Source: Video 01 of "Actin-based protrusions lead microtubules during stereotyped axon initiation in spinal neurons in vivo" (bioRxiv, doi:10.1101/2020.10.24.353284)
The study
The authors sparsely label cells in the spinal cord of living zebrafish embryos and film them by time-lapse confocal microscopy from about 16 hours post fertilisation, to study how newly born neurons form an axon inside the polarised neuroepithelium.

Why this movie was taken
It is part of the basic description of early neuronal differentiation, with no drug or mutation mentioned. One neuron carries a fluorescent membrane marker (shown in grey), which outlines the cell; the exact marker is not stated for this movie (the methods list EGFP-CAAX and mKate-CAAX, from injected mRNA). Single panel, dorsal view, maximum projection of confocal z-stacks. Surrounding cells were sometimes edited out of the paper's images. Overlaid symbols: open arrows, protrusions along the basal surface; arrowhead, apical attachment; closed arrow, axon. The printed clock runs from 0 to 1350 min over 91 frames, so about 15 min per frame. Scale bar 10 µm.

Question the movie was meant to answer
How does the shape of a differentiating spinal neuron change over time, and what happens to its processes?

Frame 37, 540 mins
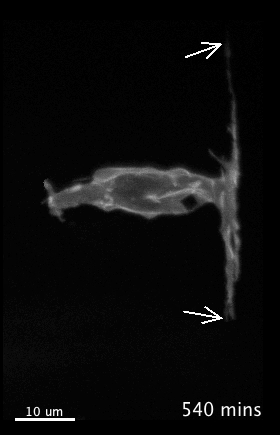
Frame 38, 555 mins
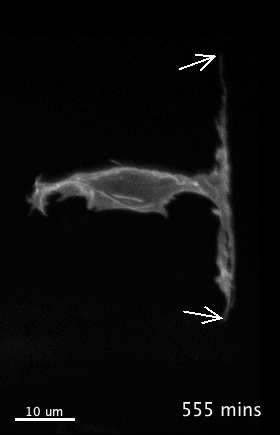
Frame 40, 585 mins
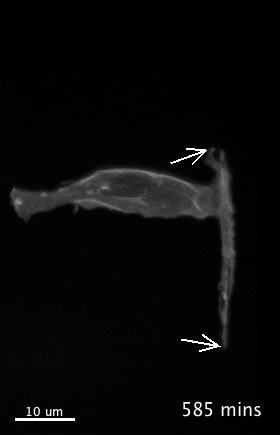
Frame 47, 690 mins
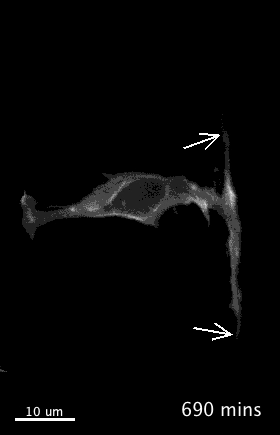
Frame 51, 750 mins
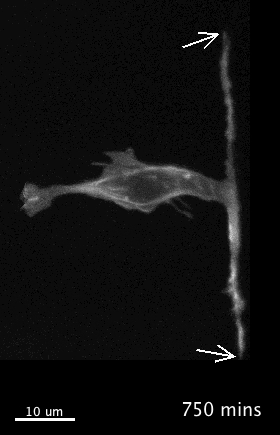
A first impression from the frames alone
The flank that is repeatedly hollowed out and probed is the side from which the axon later leaves. Seen: a notch appears at the basal neck at 495 min, a closed gap at 540, a bay at 555, and further bays or filopodia at 645-690, 720-765, 810-885 and 915-990 min. These are strongly biased to one flank. An 11 µm process leaves this flank at 990 min and is lost. The axon emerges on the same side from 1095 min and grows out there by 1215. Inference: a local cue, fixed neighbour or cortical domain could bias this flank hours before the axon. The 990 min process might be an early failed attempt.

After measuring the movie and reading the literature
Neuron's filopodia lean toward later axon side
In one newborn zebrafish spinal neuron, thin protrusions near the cell's outer end became more common on one flank about six hours before the axon left on that side, but the hollows reported there formed on the other flank too, and one cell cannot show that the axon side was marked in advance.

What cannot be tested comes first. The claim that a flank foretells the axon needs many cells, 3D depth and labelled neighbours; here there is one cell in projection, and 0 of 5 other opened movies shows T-stage flank and axon exit together. A side match in one cell is close to a coin toss.

Before growing an axon, a zebrafish spinal neuron is T-shaped, attached apically with two transient basal arms. The first reader saw its neck repeatedly hollowed and probed on one flank, and the axon later leaving there.

The hollows exist: a notch (frame 34), a hole (36-37), a bay (38-39) and intermittent bays to about frame 67, with the hole also in the source figure. Their one-sidedness fails. While the neck thins from about 12 to 3.5 µm, pockets open on both sides, and the lower exceeds the upper in only 8 of 29 frames between 34 and 62. The upper measure includes a sloping shoulder, so lower bays may still be sharper, but an upper notch is plain when the first lower one appears.

The probing partly holds. Early filopodia on the basal half favour the other flank (upper in 17 of 33 frames, lower in 6). In clean frames 51-67 they favour the lower flank in 12 of 17 frames, the upper in 3 (3.3 vs 1.5 µm per frame), at all four thresholds, though the lean weakens after frame 58. This begins by 750 min, about 5.75 h before the first axon arrow, not at 495 min.

The axon roots about 30 degrees to the lower side of basal; the process at 990 min starts at +28 degrees. That process is thin and gone by frame 69, so by the paper's own width and duration values it resembles a filopodium more than a failed axon.

Between them the cell rounds up, so flank identity is lost. Insets place neck and axon in the same baso-ventral region, where nearly all these axons start.

The most economical reading, inferred, is that neck thinning opens both corners while protrusions concentrate toward the pole that will bear the axon. The paper reports that restriction in the last two hours, and retinal neurons bias filopodia toward their axon exit one to two hours ahead. What remains is an earlier lean in one spinal neuron. Cause and predictive value are untested; blind scoring of many neurons in 3D would settle it.

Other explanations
A. A persistent domain or neighbour marks the lower flank before the axon (about 15%). For: filopodia lower in 12 of 17 frames at 51-67; process base +28 deg vs axon +28 to +33 deg. Against: pockets lower-larger in only 8 of 29 frames, early filopodia favour the other flank, bias weakens at 59-67, and the cell rounds up between 1005 and 1095 min so flank identity is not tracked. Untested: any marker.

B. A neighbour fills the bay, independent of axon side (about 15% as cause of the bay). For: smooth round outline, filopodium around the gap in 52 and 56. Against/untested: neighbours unlabelled, surroundings sometimes edited out.

C. The 990 min process is a failed axon (about 8%). For: length, base angle. Against: 0.5-0.7 µm wide, gone within 30 min; the paper's axon-like protrusions in nocodazole average 9.4 µm long, 4.2 µm wide, 62 min and non-axonal ones 4.4 µm, 0.98 µm, 16 min. Only its length is axon-like.

D. Projection: bay and axon root at different depths (about 25% as a contributor, not exclusive of the others). Insets do not resolve the bay's depth.

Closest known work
Nearest: PMC1636330 (passages opened). In live zebrafish retina, basal filopodia are highly dynamic for 1-2 h before axonogenesis and 'often biased towards the site of the optic nerve exit'. Same: filopodia lean to the axon side beforehand. Differs: retinal cells, shorter lead, no T-shaped stage. What is left as new: 1 spinal neuron with a lean about 5.75 h ahead, during the T stage.
PMC9638849 (passages opened): published version, same cell; baso-ventral restriction of protrusions, no flank analysis in passages read.
PMC6584357 (passages opened): T stage, arms, filopodia-rich rounded soma before the axon; arm asymmetry not related to axon side in passages read.
PMC3087191 (passages opened): laminin contact sets the axon site in retina; no bays.
PMC3121664 (search result only, not opened): Rohon-Beard axon F-actin.

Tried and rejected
Raw outline depth was similar on both sides; its tilt-corrected version was unstable. Closing area misses wide bays, so row-gap area at three thresholds was used. The first filopodia count included posterised frames and frames without a detected arm, so it was repeated on frames 51-67 at four thresholds; classifying sides by soma axis or by a horizontal line gave identical results. The 51-67 window was chosen for image quality but after seeing the data. Automatic axon-root angles failed in most late frames. Frame-to-frame P values were not used as evidence for a population.

